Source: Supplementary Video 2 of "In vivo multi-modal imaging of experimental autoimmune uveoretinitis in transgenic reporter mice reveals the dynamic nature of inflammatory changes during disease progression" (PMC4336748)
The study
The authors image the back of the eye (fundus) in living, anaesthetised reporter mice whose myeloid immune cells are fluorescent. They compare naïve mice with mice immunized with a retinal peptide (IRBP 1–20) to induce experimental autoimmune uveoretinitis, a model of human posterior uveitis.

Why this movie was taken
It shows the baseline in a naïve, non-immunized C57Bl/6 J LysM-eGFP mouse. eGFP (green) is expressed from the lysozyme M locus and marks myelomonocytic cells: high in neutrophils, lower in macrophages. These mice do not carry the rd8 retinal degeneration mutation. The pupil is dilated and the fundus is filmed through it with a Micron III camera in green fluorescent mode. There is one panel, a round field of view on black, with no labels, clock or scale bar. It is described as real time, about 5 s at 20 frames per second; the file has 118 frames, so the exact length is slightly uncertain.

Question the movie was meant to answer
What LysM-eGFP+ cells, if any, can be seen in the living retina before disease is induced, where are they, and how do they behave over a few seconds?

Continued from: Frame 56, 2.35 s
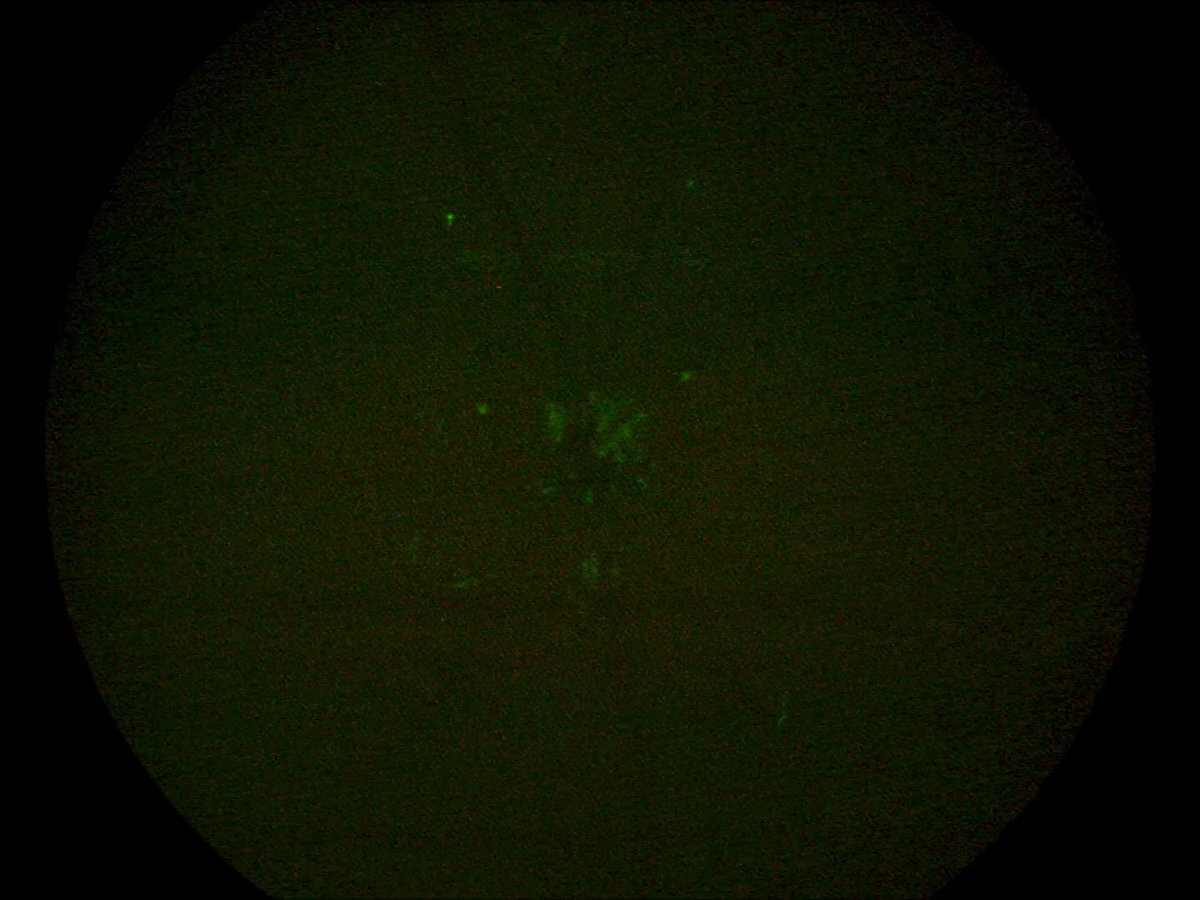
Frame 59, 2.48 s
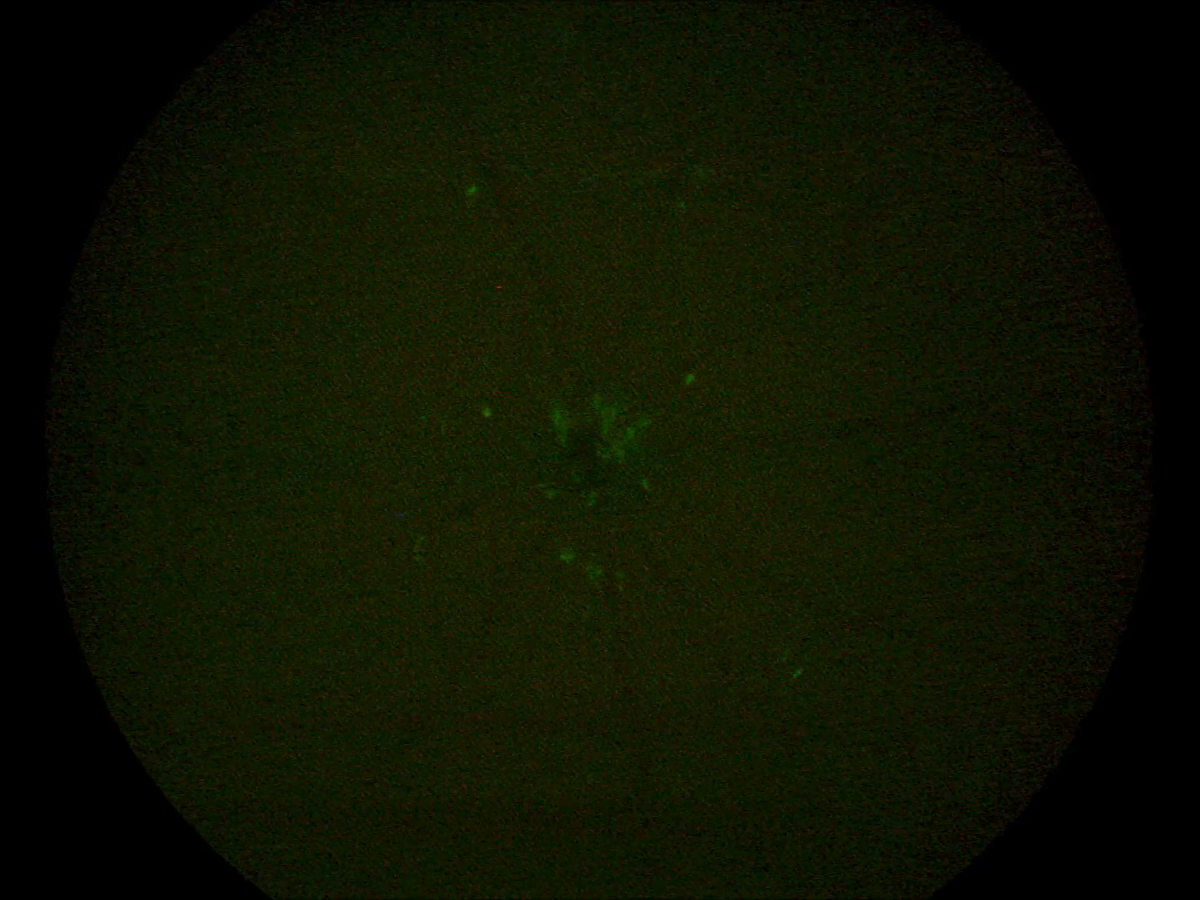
The naïve retina releases its briefly held leukocyte, so this hold, like the one beside the disc, did not become lasting adhesion. The eGFP+ cell that was compact and bright at 2.35 s dims as it moves off at 2.39 s. By 2.44 s it sits further along, slightly farther from the disc, and then barely advances. The other cell that appeared with it, many cell lengths away, creeps toward the disc instead. Such different headings and uneven steps fit separate branches of a capillary bed, where a stiff leukocyte stalls at a narrowing until pressure pushes it through.

Another leukocyte repeats an earlier journey. A faint curve at 2.35 s lies where one lay at 1.67 s, and an elongated cell then appears near the paired patches at 2.44 s and closes on them, more compact, by 2.48 s. The places match closely, so both cells probably used one capillary route. Far from the disc, two faint signals advance in the same general direction, possibly two leukocytes in file, though their identities are uncertain between frames.

The disc-margin and flanking cells only share a slight eye movement, still fitting residents.

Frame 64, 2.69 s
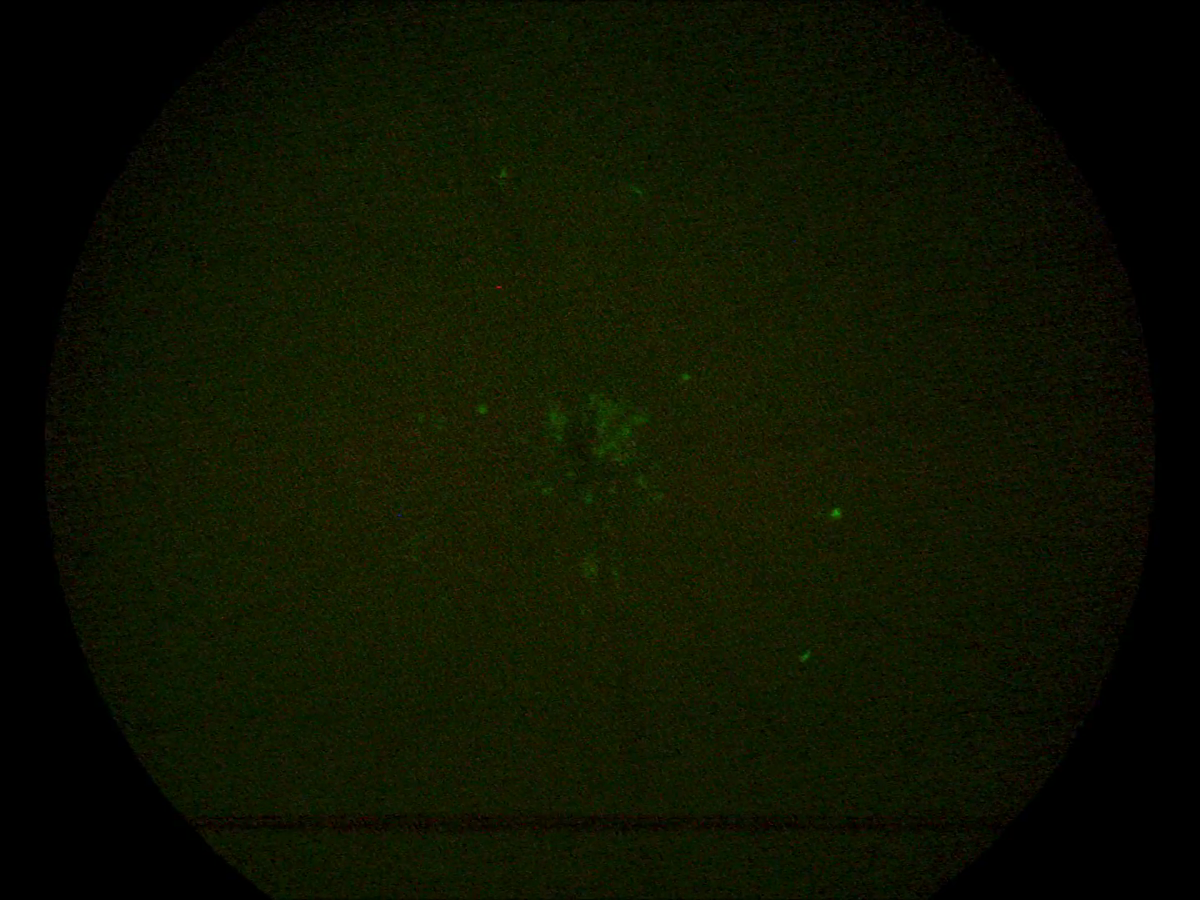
The naïve retina lets another leukocyte pass a resident site without adding it to the group. The eGFP+ cell approaching the paired patches merges with the nearer patch by 2.56 s, forms one compact, brighter spot at 2.61 s, and by 2.65 s leaves the patch as dim as before. The brightening was therefore probably overlap, with the cell in a capillary crossing the patch in this view, rather than increased reporter expression.

Far from the disc, one elongated cell creeps sideways relative to the disc, changing shape and brightening, as a leukocyte held in a narrow segment might. Its faint companion heads toward the disc and is lost by 2.65 s, so they probably follow different branches. Elsewhere, a nearly stalled cell stretches at 2.61 s and disappears; a faint cell further out at 2.69 s may be the same one, released.

A faint curved trail well out from the disc at 2.65 s becomes a compact, bright cell at its end by 2.69 s. Trail and stopping place match those of the cells at 0.00–0.13 s, so a later leukocyte is probably slowing in the same winding capillary.

The disc-margin and flanking cells remain in place.

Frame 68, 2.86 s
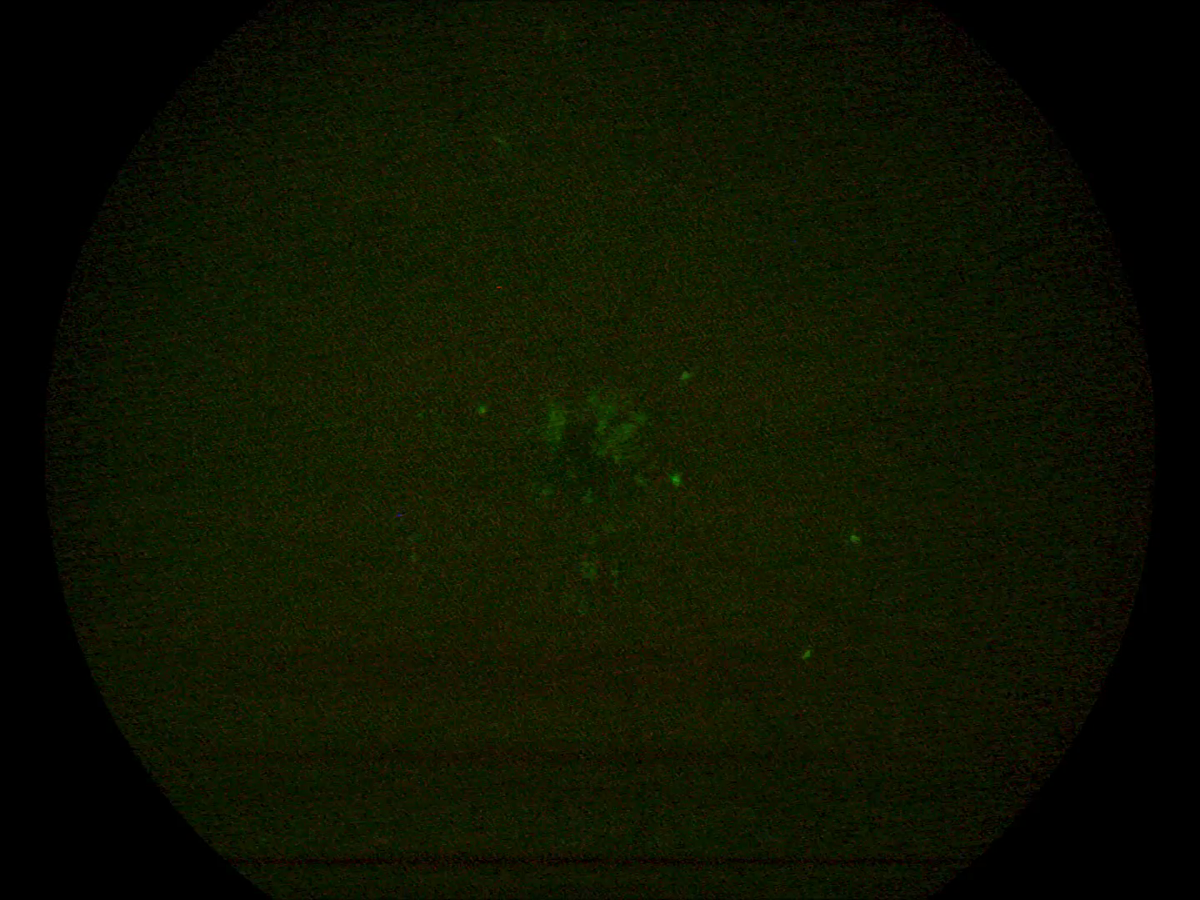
The naïve retina has another leukocyte pausing next to the disc while cells in other small vessels creep on. A bright, compact eGFP+ cell appears at the disc margin by 2.78 s and does not visibly move by 2.86 s. It sits where the cell at 2.09–2.22 s sat, after a faint signal on the same approach at 2.69 s. Two leukocytes stopping at one point suggest a fixed feature of the vessel, probably a capillary bend or narrowing, though a sticky patch of endothelium cannot be excluded. The bright cell farther out edges along its winding route, dims and slows again, close to where one lingered at 0.13–0.30 s. Beyond it, the elongated cell stays almost still, as if held in a tight segment.

Across the disc, one cell moves steadily outward and stretches into a faint, curved form, while its companion is lost. A thin radial streak at the disc edge, seen at 2.78 s and gone by 2.86 s, lies in the large vein identified earlier and is probably a fast transit. Neighbouring images repeat, so short pauses are uncertain.

The disc-margin cells, flanking cells and paired patches hold position.

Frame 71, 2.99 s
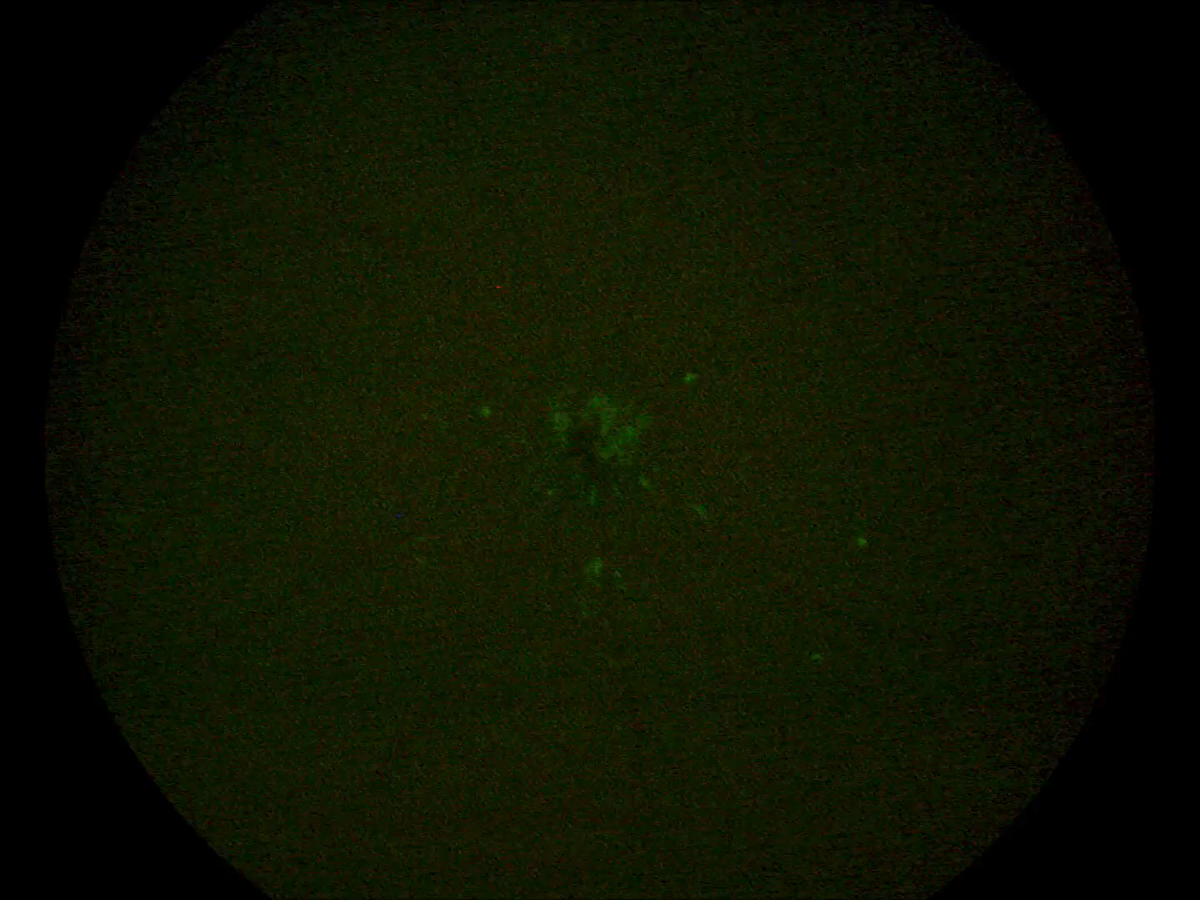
The naïve retina frees the leukocyte held beside the optic disc, showing that this hold, too, was temporary. After allowing for a small shared eye movement, the eGFP+ cell edges outward through 2.95 s while still compact and bright, by about half its length per frame. By the next frame it has moved about three times as far as in either earlier step and become a faint, curved form. Slow creep followed by sudden stretching and faster movement fits a stiff cell clearing a capillary narrowing. Loss of a weak endothelial tether could look similar, but firm arrest now seems unlikely.

Another elongated cell appears on the disc side of the paired patches at 2.91 s, overlaps the nearer patch at 2.95 s, and still brightens its outer edge at 2.99 s. It moves outward from the disc, whereas the earlier cells came in from one side. Two small vessels may therefore meet or cross here.

Farther out, one bright cell stays nearly stalled, while the other dims and changes shape, perhaps starting to move. The faint curved cell across the disc is lost by 2.91 s. The disc-margin and flanking cells remain in place.

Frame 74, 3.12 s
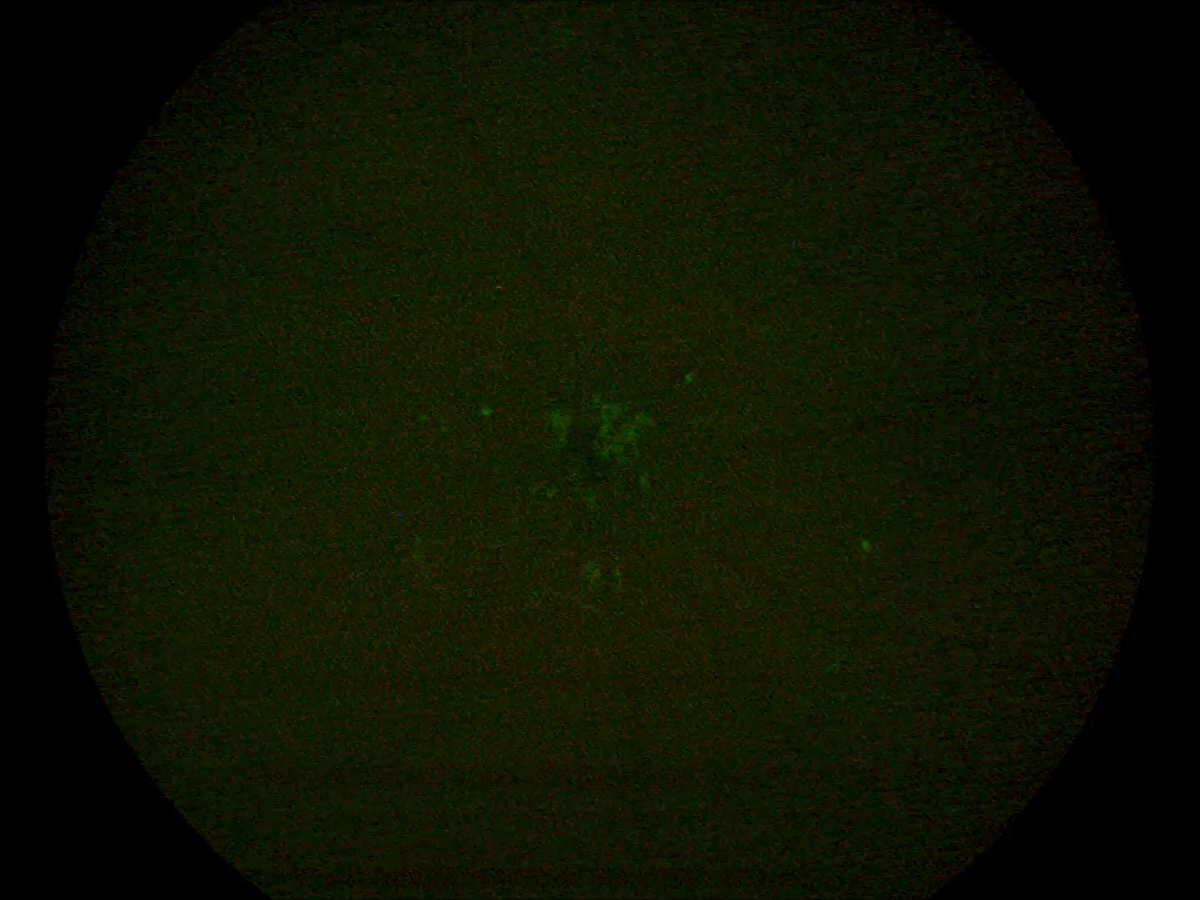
The naïve retina is clearing some small vessels while one leukocyte stays held farther out. The freed eGFP+ cell that had become a faint curve beside the disc is gone by 3.08 s, whereas the flanking cells barely shift, so flow or a drop in depth probably removed it. Of the two distant cells, one dims by 3.08 s, edges onward and is almost undetectable by 3.12 s. Its fading could mean that it is stretching, speeding up or leaving the focal plane.

The other stays bright, turns from rounded to slightly slender, and creeps outward by less than its own length. That fits a leukocyte deforming in a tight capillary segment, since firm arrest should stop this advance, although slow movement on a weak endothelial tether remains possible. It lies where a cell lingered at 0.13–0.30 s, which again points to a fixed narrow spot.

The cell overlapping the nearer paired patch has left by 3.08 s, and the patch stays behind. Both patches and the disc-margin cells persist, again fitting residents.

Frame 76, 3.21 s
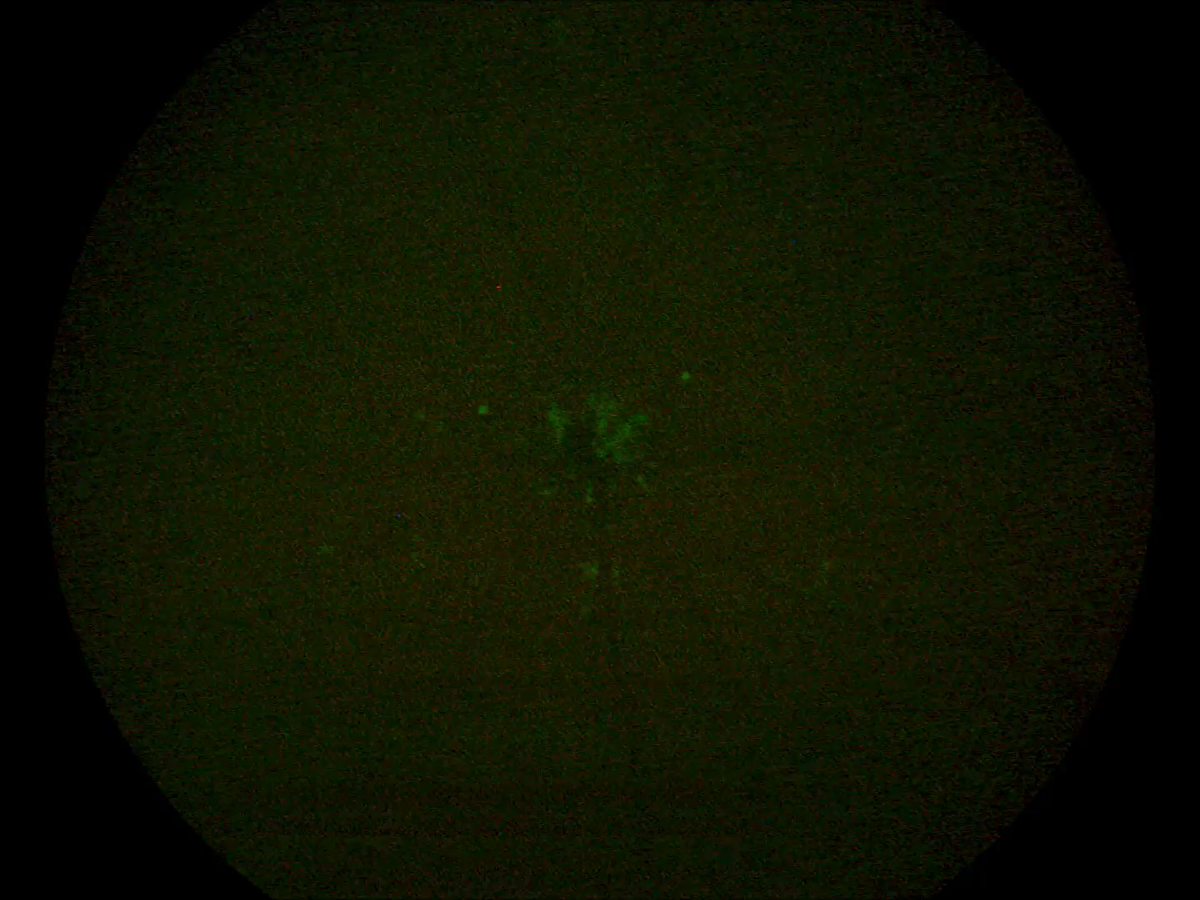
The naïve retina probably frees its last bright held leukocyte, so even the longest recent hold looks temporary. The distant eGFP+ cell is compact at 3.12 s. By 3.16 s its place holds only a faint, drawn-out signal extending toward the disc, and by 3.21 s a weak spot lies several cell lengths closer to the disc. The flanking cells merely share a small eye movement, so loss of focus across the whole eye does not explain the change.

A leukocyte that stretches and speeds up spreads its light, so clearing a capillary narrowing would dim it this way. It had been creeping outward, so the inward signal implies a bend. At 0.21–0.30 s a leukocyte on this route lay in almost the same place, which supports a bend here over an unrelated second cell, although the new signal is weak. In either case, lasting adhesion now seems unlikely.

Across the disc, a faint new spot may be another transit, though it is near the noise. The disc-margin cells and the paired patches persist, still fitting residents.

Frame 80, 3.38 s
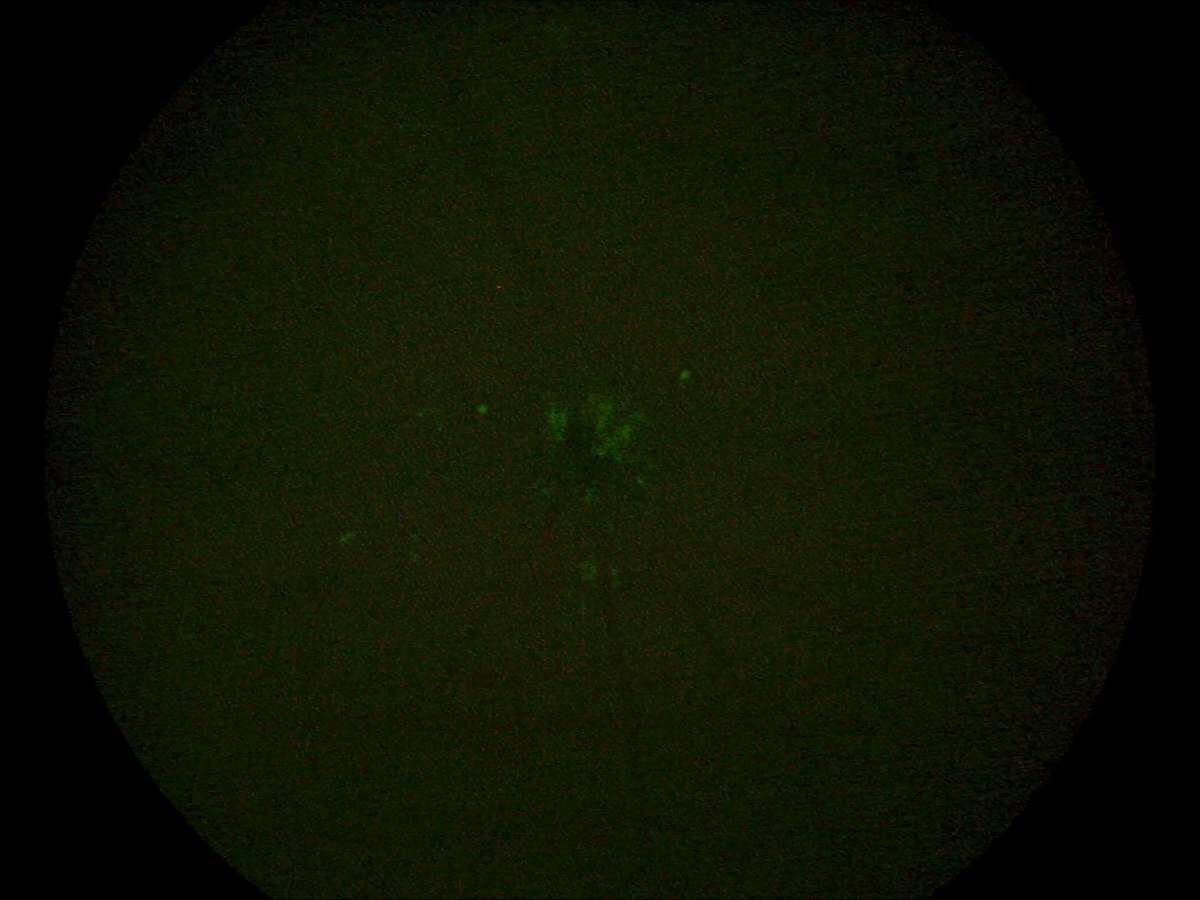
The naïve retina now has one clear eGFP+ leukocyte in transit, well out from the disc, and it is probably slowing as it enters a tighter capillary segment. The faint spot that was near the noise at 3.21 s was real: it advances toward the disc by about a cell length by 3.29 s, then takes a shorter step by 3.38 s and becomes slender. The nearby flanking cell barely shifts, so this is the cell's own travel. Neutrophils crawling on endothelium typically need tens of seconds or more to cover such a distance, so flow must be pushing it, although a brief tether could add drag. Slower travel also concentrates its light, so it stands out more without more reporter expression.

Across the disc, the weak signal left by the released leukocyte is lost by 3.29 s, as expected if that cell has been carried on. The weak spots beyond the flanking cell flicker at 3.38 s but have been there since the start, so they are probably dim residents. The disc-margin cells and paired patches keep their places, and no leukocyte joins them.

